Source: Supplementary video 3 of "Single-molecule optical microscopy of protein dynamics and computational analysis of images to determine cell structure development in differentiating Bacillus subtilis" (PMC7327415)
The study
The authors image the membrane phosphatase SpoIIE in live, sporulating B. subtilis by rapid single-molecule fluorescence microscopy (Slimfield), asking where it is, how many molecules each spot holds and how it moves.

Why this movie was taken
It is one of three example Slimfield movies (S1 to S3). SpoIIE is tagged with the yellow fluorescent protein mYPet from the chromosome and is probably the green signal here. Cells were starved to sporulate and placed on agarose. Sampling is 5 ms per frame; the printed clock runs from 0 to 245 ms. Laser illumination progressively bleaches mYPet, which the authors use for molecule counting. The dotted outline is probably the computed cell boundary, the vertical dotted line probably the boundary between compartments, and the thin white lines probably tracks of detected spots; the caption explains none of these. Sporulation stage and scale bar length are not stated.

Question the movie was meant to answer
How is SpoIIE-mYPet fluorescence distributed in the cell, and how do any detected spots behave over milliseconds?

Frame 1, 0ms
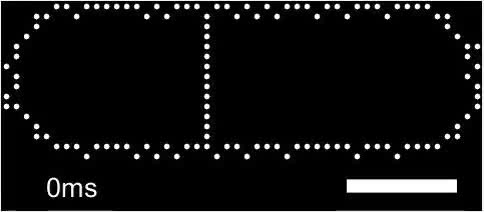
This sporulating *Bacillus subtilis* cell carries SpoIIE, a membrane-anchored PP2C-type phosphatase that links cell shape to cell fate. From other work, starvation activates Spo0A, which switches on *spoIIE*. SpoIIE then joins FtsZ at the division site and helps to place the septum near one pole. After division it becomes enriched in the small forespore, where it dephosphorylates SpoIIAA. SpoIIAA can then displace the anti-sigma factor SpoIIAB from σF, so the forespore starts its own gene programme while the mother cell does not. The experiment asks where SpoIIE-mYPet sits and how its assemblies move, since clustered molecules should diffuse differently from single ones and bleaching steps allow them to be counted.

At 0 ms the cell shows no detectable SpoIIE-mYPet, either along its membrane or at the marked boundary; only the computed outline is visible. This probably means that excitation had not yet begun or that the display hides dim signal, so it is not evidence that the protein is absent. The boundary lies about two-fifths of the way along the cell, less polar than a typical new sporulation septum. The smaller compartment is the likelier forespore, but the outline alone cannot establish compartment identity or stage.

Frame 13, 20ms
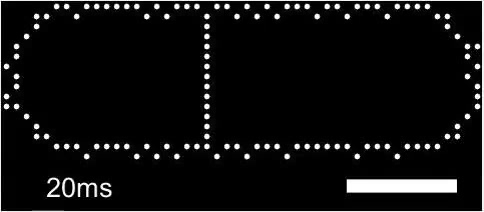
SpoIIE-mYPet remains undetectable from 0 to 20 ms, with no signal along the membrane, at the compartment boundary or in either compartment. The cell could not have changed its SpoIIE content meaningfully in this time, because synthesis, degradation and septum growth take seconds to many minutes. Individual membrane proteins could still have moved tens to a few hundred nanometres, but nothing here reports that motion.

Darkness at five successive time points makes a single missed exposure less likely. It fits the earlier suggestion that laser excitation had not yet begun, although a display threshold that hides dim signal remains possible. Bleaching is a poorer explanation, since no bright phase came before the darkness. The unchanged outline is a computed overlay, so it says nothing about whether the cell or septum moved.

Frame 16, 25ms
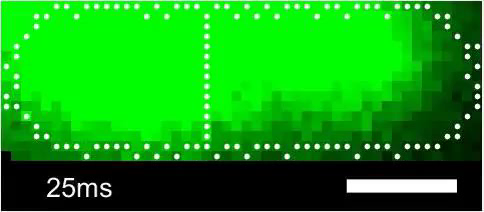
The cell already held its fluorescent SpoIIE-mYPet, and laser excitation most likely began between 20 and 25 ms. Emission jumps from nothing to display saturation within one 5 ms sample, far too fast for synthesis, mYPet maturation or recruitment. This favours the earlier idea of delayed excitation over a threshold hiding dim signal.

Signal fills most of the smaller compartment and continues across the boundary into the larger one, fading toward the larger compartment's far pole and along one long side. That lopsidedness could reflect SpoIIE enrichment in a forespore, but the signal also spills past the outline near the smaller compartment, so a neighbouring cell, uneven illumination or a misplaced outline could contribute. Autofluorescence may add to it as well.

A membrane protein can appear to fill the cell because blurred light from the upper and lower membranes overlaps. Saturation hides any septal band or clusters, and no spots are resolved or tracked yet. Bleaching should thin this signal.

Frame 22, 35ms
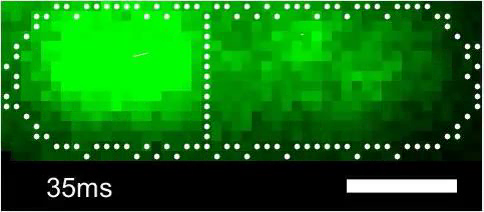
The cell's SpoIIE-mYPet is bleaching, which uncovers a strong bias toward the smaller compartment. Within 10 ms the larger compartment loses all its saturated area, while a core covering about two-fifths of the smaller one stays saturated. Proteolysis or transport could not do this so fast, though rapidly bleaching autofluorescence may contribute. The bias strengthens the case for a SpoIIE-enriched forespore, but uneven illumination is not excluded. The spill beyond the outline fades too; a neighbouring cell would also bleach, so this does not separate a neighbour from blurred light. SpoIIE shows no distinct band at the marked boundary; the remaining saturation lies inside the smaller compartment, where it could still hide clusters.

In the larger compartment, a compact patch stands out at 30 ms and dims in place by 35 ms, when a very short track marks it. It stays about a third brighter than its surroundings, so it is probably a slow-moving SpoIIE assembly bleaching along with the rest, although the 30 ms value is saturated. Of two tracks in the smaller compartment at 30 ms, one remains, unchanged; the other's loss need not mean disassembly.

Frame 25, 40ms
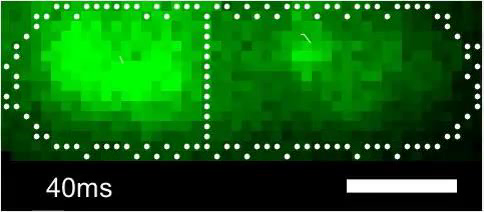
SpoIIE-mYPet keeps bleaching, and as the larger compartment's diffuse signal falls, one compact SpoIIE focus stands out more clearly there. Its brightest part shifts slightly toward the cell's long axis, and the track gains a short segment in the same direction. The agreement supports a real mobile assembly, probably diffusing in the membrane, and weakens the idea of a noise peak. The step is only about one camera pixel, close to plausible localisation error, so it gives neither a diffusion rate nor evidence of directed transport.

The smaller compartment stays much brighter, but its saturation is breaking into an uneven patch that lies away from the marked boundary. This still argues against a dominant septal band, while the uneven texture could be overlapping SpoIIE assemblies or photon noise. The earlier track there has gone and a short one appears nearby. In such a crowded background it may be a different assembly, so I would not read it as movement.

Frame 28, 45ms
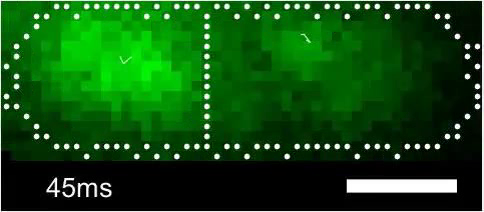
SpoIIE-mYPet loses more fluorescence to bleaching, and the smaller compartment has now fallen below saturation, where its mean signal is about 1.9 times that of the larger one. The excess is therefore not a display artefact. Brightness falls by about two-fifths across the marked boundary, so the bias follows the compartments, which a smooth gradient in laser light would not readily produce. The smaller compartment's signal is a broad, uneven patch with no distinct band at the boundary. Many overlapping SpoIIE assemblies above and below focus would produce this.

The short track in the smaller compartment gains a segment that turns back sharply, as expected for a randomly diffusing assembly, but localisation error or linking to a neighbouring spot in this crowded background could do the same. In the larger compartment, the SpoIIE focus dims only in step with its surroundings and remains about half as bright again as them, while its track adds only a tiny step. The assembly has probably lost active fluorophores while staying in place; dimming does not mean that SpoIIE dispersed.

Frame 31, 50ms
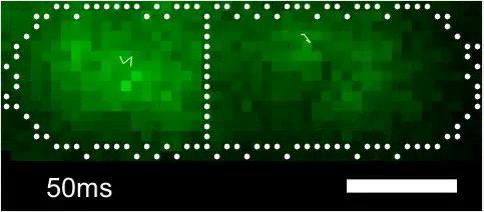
SpoIIE-mYPet bleaches sharply in the smaller compartment within this 5 ms step, by about a quarter, while the larger compartment dims by about an eighth. Stronger laser light over the smaller compartment would both exaggerate its brightness and speed its bleaching, so this step alone could suggest uneven illumination. Over the 10 ms since 40 ms, however, the two compartments have lost similar shares, about 40% and 36%, so one uneven step is weak evidence. The smaller compartment remains about 1.7 times as bright. Fast-bleaching autofluorescence could contribute. No septal band emerges at the marked boundary as the glare falls.

The tracked SpoIIE assembly there gains a third segment, again reversing direction, so its zigzag stays within about a tenth of the cell's width. This fits random local motion with little net travel, but localisation error could produce it too. Isolated bright points nearby are narrower than a blurred spot should be, so they are probably noise rather than new assemblies.

The larger compartment's track does not extend. Its SpoIIE focus loses nearly half its excess over the surroundings but remains the brightest place in that compartment, so the assembly is probably still there with fewer active fluorophores, though defocus remains possible.

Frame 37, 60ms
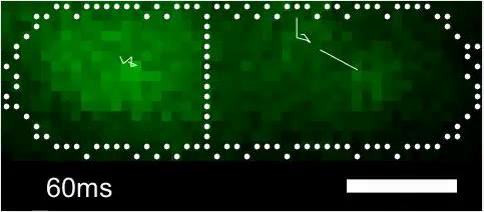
SpoIIE-mYPet keeps bleaching, and since 50 ms the larger compartment has dimmed proportionally more, so the smaller one is again about 1.9 times as bright. The narrowing of the gap noted at 50 ms therefore did not continue, and the evidence for stronger laser light over the smaller compartment weakens. No band appears at the marked boundary.

In the smaller compartment, the tracked SpoIIE assembly adds two short, reversing segments and stays close to its starting place, still consistent with local random motion or localisation error.

In the larger compartment, the SpoIIE focus almost merges with its surroundings at 55 ms, then stands out again at 60 ms while they keep fading. Bleaching cannot restore it, so its remaining mYPet probably blinked or passed briefly out of focus. Its track resumes, doubles back, then steps about an eighth of the cell's width toward the long side, and the recovered patch lies on that side too, which supports real motion. A new track leaps more than a quarter of the cell's width in 5 ms. That is probably too fast for a membrane-anchored assembly, and it joins an isolated bright point at 55 ms to a faint patch near one already present at 50 ms. Mislinking is likelier than movement.

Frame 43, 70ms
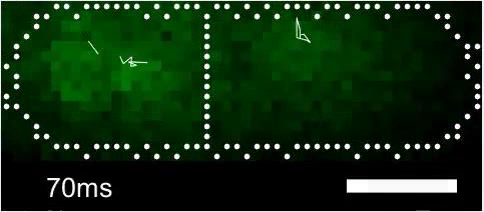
Bleaching has now thinned SpoIIE-mYPet enough that the smaller compartment's broad patch breaks into two uneven regions, one toward its pole and one near mid-compartment. These may be separate groups of SpoIIE assemblies, but their outlines change between 65 and 70 ms, so photon noise contributes. The compartment still outshines the larger one about 1.7-fold, and no band appears at the marked boundary.

The long-tracked assembly there makes its largest step yet at 65 ms, about an eighth of the cell's width toward the boundary, then adds nothing at 70 ms. A diffusing assembly could do this, but so could linking to a neighbour. A new short track appears on the poleward side, near signal that was brighter at 65 ms; its assembly probably became detectable as the background fell.

In the larger compartment, the SpoIIE focus persists, about 40% brighter than its surroundings. Its brightest part lies at the long side at 65 ms and is back near its earlier position by 70 ms, and the track returns with it. That agreement points to one assembly moving randomly in a small area rather than being transported. The long leap seen at 60 ms disappears without continuing, strengthening the mislinking explanation.

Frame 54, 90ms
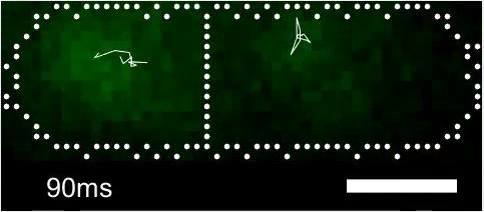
SpoIIE-mYPet bleaches at the same rate in both compartments: from 45 to 90 ms each loses about 69% of its signal, and the smaller one is still nearly twice as bright. If stronger laser light alone made it brighter, it should have bleached faster, so this favours a genuine SpoIIE enrichment, with no band at the marked boundary. The two bright regions seen there at 70 ms blend into one changing patch, so they were probably not stable groups of assemblies.

The long-tracked assembly makes three successive steps, ending nearly a quarter of the cell's width poleward by 85 ms, then turns back slightly. Random diffusion could produce this run, but the track ends close to the poleward track that vanished after 70 ms, so the software may have linked two assemblies. The run starts from the zigzag rather than from the 65 ms outward tip, so the apparent pause at 70 ms may have been a retraced return.

In the larger compartment, the SpoIIE focus brightens nearer the long axis at 80 ms and the track steps that way, then turns back from 85 ms as that patch fades. The focus still stands out at 90 ms. Its excess has fluctuated without a clear decline since 60 ms while its surroundings have lost about half their light, as one or a few surviving mYPet molecules would do.

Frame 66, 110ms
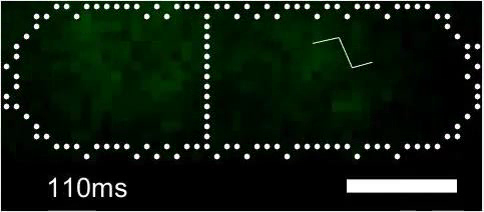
SpoIIE-mYPet keeps bleaching, and the smaller compartment remains about 1.6 times as bright at 110 ms. The contrast narrows at 95 ms when the larger compartment brightens, then widens again; from 100 to 110 ms both lose about a third of their signal. Bleaching removes fluorescent tags, not SpoIIE. In the smaller compartment the brightest patch lies toward the pole to 100 ms and near mid-compartment at 105 ms, and no band appears at the marked boundary. The long-tracked assembly there turns toward a long side, then poleward, before its track ends after 100 ms. Its spot probably bleached below detection, though defocus could also end it.

In the larger compartment, the old SpoIIE focus drops to background in one 5 ms step at 95 ms and its track ends, as loss of its last fluorophores would produce, although blinking or departure could too. At the same moment a broad patch brightens farther toward the far pole, lifting the whole compartment by about a quarter. Bleaching cannot do this; SpoIIE moving into focus or mYPet blinking could. A new track starts there and zigzags about two-fifths of the cell's width toward the boundary by 110 ms, in steps larger than the earlier local motion. At 105 and 110 ms it ends near local bright patches, so a fast-diffusing assembly is possible, but mislinking between such patches is not excluded.

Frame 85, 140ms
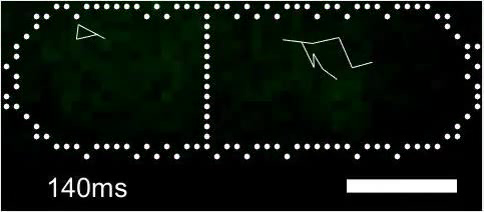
Bleaching leaves few fluorescent SpoIIE-mYPet molecules, but the bias does not disappear. The compartments come closest at 125 ms, when a patch in the larger one makes them nearly equal, and by 140 ms the smaller is again about 1.6 times as bright. Both are faint, so single bright molecules now sway the ratio. No band appears at the marked boundary.

In the larger compartment, the tracked assembly advances about a fifth of the cell's width toward the boundary at 115 ms, over a local patch that brightens while neither compartment brightens overall, so a laser surge is not the cause. It then apparently retraces part of that step and zigzags back toward the long axis and far pole, while signal becomes brighter on that side. This reversal argues against directed transport and fits diffusion, although linking between separate blinking molecules remains possible.

In the smaller compartment, two short tracks vanish within one sample, probably noise or briefly detected molecules. A third, near the long side toward the pole, loops back near its start by 140 ms. At 135 ms a patch about twice as bright as the compartment's typical level lies beside it, so at least that point probably marks SpoIIE; the patch is gone by 140 ms, which fits blinking or defocus.

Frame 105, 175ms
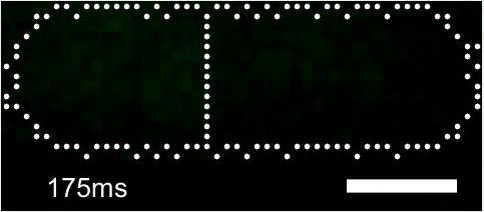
The main change is a brief recovery of SpoIIE-mYPet signal in the smaller compartment at 165 ms. Its mean brightness rises by about half in 5 ms while the larger compartment keeps fading, then falls back by 170 ms. A laser surge would have lifted both, and bleaching cannot do it, so mYPet molecules probably returned from dark states or moved into focus. The added light is broad, strongest toward one long side and the boundary half, with no septal band. From 165 to 175 ms the smaller compartment stays two to three times as bright as the larger, though both are close to background. No track remains at 175 ms; the protein is presumably still there, only unseen.

In the larger compartment, the tracked assembly barely moves at 145 ms, leaps more than a quarter of the cell's width toward the long side and boundary at 150 ms, then returns almost along the same line at 155 ms. The faint patch near the starting point dims during the leap and brightens on the return, so one emitter probably blinked or sank into noise while the software linked another peak. The track is gone by 160 ms.

In the smaller compartment, the surviving assembly drifts toward the long axis until 155 ms, then jumps back nearly a quarter of the cell's width before disappearing. This could be diffusion or mislinking. Brief tracks at 155, 165 and 170 ms do not persist.

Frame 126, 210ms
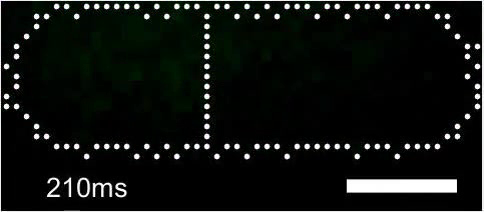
A few SpoIIE-mYPet molecules still emit intermittently in the smaller compartment. Near that compartment's pole, faint signal brightens at 180 ms, which bleaching cannot do; mYPet recovering from a dark state or a molecule moving into focus could. The bright patch shifts toward the long axis at 185 ms and back at 190 ms, and a track there steps the same way both times, by about a tenth of the cell's width. That agreement supports one real emitter moving locally in the membrane, although the steps are not far above likely localisation error. The patch and its track are gone by 195 ms, probably through bleaching or blinking.

The other tracks are weaker. In the larger compartment, one makes a single step of more than a quarter of the cell's width. In the smaller compartment, a track near the boundary makes an equally long step and then a short one, and a separate short step appears at 200 ms; all are gone by 205 ms. The long steps are more likely mislinking than SpoIIE movement. At 205 and 210 ms the remaining haze is more than twice as bright in the smaller compartment, as expected for residual SpoIIE bias, but it is so close to background that autofluorescence could also produce it. No band appears at the marked boundary.

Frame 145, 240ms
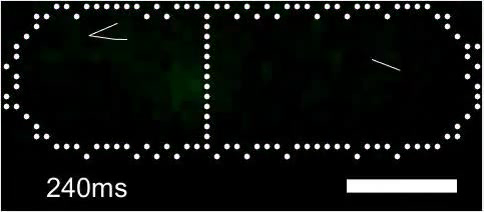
A few SpoIIE-mYPet molecules still emit intermittently, and in the smaller compartment they do so repeatedly at one place beside the marked boundary. Faint signal there rises at 215 ms to about four times that in the rest of the compartment, halves by 220 ms, is absent at 225 ms, then returns to nearly the same spot at 230 and 240 ms. Repeated return to one place is unlikely for noise and fits blinking mYPet on SpoIIE that stays put, although a molecule moving in and out of focus could also do it. The patch does not span the cell, so it is not a septal band, but a small group of SpoIIE near the septal membrane is possible.

The larger compartment holds the best-supported late track: from 220 to 225 ms a faint patch shifts slightly toward the long axis and far pole, and the track steps the same way. This fits slow membrane diffusion, although localisation error is similar in size. The patch fades at 230 ms, and the track's larger reversal at 235 ms rests on little signal.

A smaller-compartment track traces a near-closed triangle in steps of about a quarter of the cell's width, so mislinking is likelier than SpoIIE motion.

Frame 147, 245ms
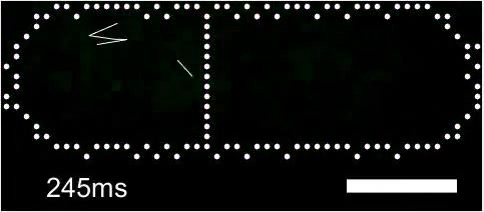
The few SpoIIE-mYPet molecules still emitting remain intermittent, and the patch beside the marked boundary halves within 5 ms without disappearing. Blinking, bleaching, defocus or noise could do this. SpoIIE could not have been degraded so fast. A new single-step track of about a seventh of the cell's width lies over the fading patch, so it may mark one of those molecules diffusing in the membrane, although one step over weak signal cannot show it.

Near the long side of the smaller compartment, the other track turns back about a fifth of the cell's width, close to an earlier vertex. Shuttling between nearly the same places over almost no signal suggests linking between noise peaks or intermittent emitters more than travel by one assembly. The larger compartment's track has gone.

The movie ends with the tags largely bleached, not the protein lost. Its best evidence is the SpoIIE bias toward the smaller compartment, probably the forespore, which kept nearly the same ratio through the main bleaching from 45 to 90 ms. Uneven illumination alone is therefore unlikely to explain it. The last tracks cannot establish mobility.

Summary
SpoIIE is a membrane phosphatase. From other work, it gathers at the asymmetric division site, is released into the forespore when division finishes and is captured at the forespore pole (PMC4714977); it then becomes enriched in the engulfing membrane through SpoIIQ (PMC11270862). In the forespore it activates σF. No protein was detectable from 0 to 20 ms. SpoIIE-mYPet became visible at 25 ms, most likely because laser excitation began, since two other cells in the same study light up at the same clock time. Bleaching then removed the glare and exposed stronger signal in the smaller compartment, probably the forespore, at about 1.7 to 2 times the larger one's mean from 45 to 90 ms. One compact focus, probably a SpoIIE assembly, stayed in nearly the same place in the larger compartment from 30 to 90 ms, with a dip at 55 ms, then was lost in one step at 95 ms. The tracked spots mostly moved locally until about 80 ms, as random membrane diffusion would produce, though localisation error could too. After 95 ms the signal became intermittent, with a brief brightening of the smaller compartment alone at 165 ms and repeated flashes beside the boundary from 215 to 240 ms. The overall decline reports loss of fluorescent tags; SpoIIE turnover, septum growth and cell-fate change are too slow to follow in 245 ms.

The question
The movie answers partly. SpoIIE-mYPet fluorescence is biased toward the smaller compartment, with dimmer signal in the larger one and no resolved band at the marked boundary. Both compartments lose about 69% of their signal between 45 and 90 ms, the brightness drops at the boundary itself, and an undivided cell in a companion movie shows no comparable early bias. Uneven illumination alone is therefore unlikely, though autofluorescence could contribute. The bias nearly disappears at 120 to 125 ms, when bright patches in the larger compartment sway the faint signal, but it returns. The larger-compartment focus is the best-resolved spot: at several times its track and its brightest part shift together by about a tenth of the cell's width and return, which fits confined or slow diffusion. Longer steps after 95 ms may be fast molecules or mislinks. Diffusion rates and molecules per spot cannot be read from these frames.

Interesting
First, the smaller compartment's signal is broad, without a septal band. SpoIIE may have left the septum and spread through the forespore membranes, as other work describes after division (PMC11270862). I am moderately sure of the pattern but unsure of the stage, because blur could hide a band. A membrane dye, an FtsZ marker and three-dimensional imaging would test this.

Second, the focus in the larger compartment lies away from the boundary and the far pole, although other work finds SpoIIE degraded outside the forespore by the protease FtsH (PMC4714977). It could be an assembly that escaped capture. From 60 to 90 ms its excess brightness shows no clear decline while its surroundings halve, and then it vanishes in one step, as one or a few last fluorophores would. Confidence is moderate that it is real and low on its function. Sparse photoactivation of SpoIIE alongside a σF reporter, with and without FtsH, would test its identity.

Third, signal recovers after heavy bleaching, most clearly across the smaller compartment at 165 ms and at one place beside the boundary at 215, 230 and 240 ms. If mYPet recovers from dark states, stepwise counts and track lifetimes would be affected. Confidence is moderate that these are real emitters, since the larger compartment does not brighten at 165 ms and the boundary site repeats, but low on the cause, since movement into focus could do the same. Immobilised purified mYPet and untagged sporulating cells, imaged under identical illumination, would separate these explanations.

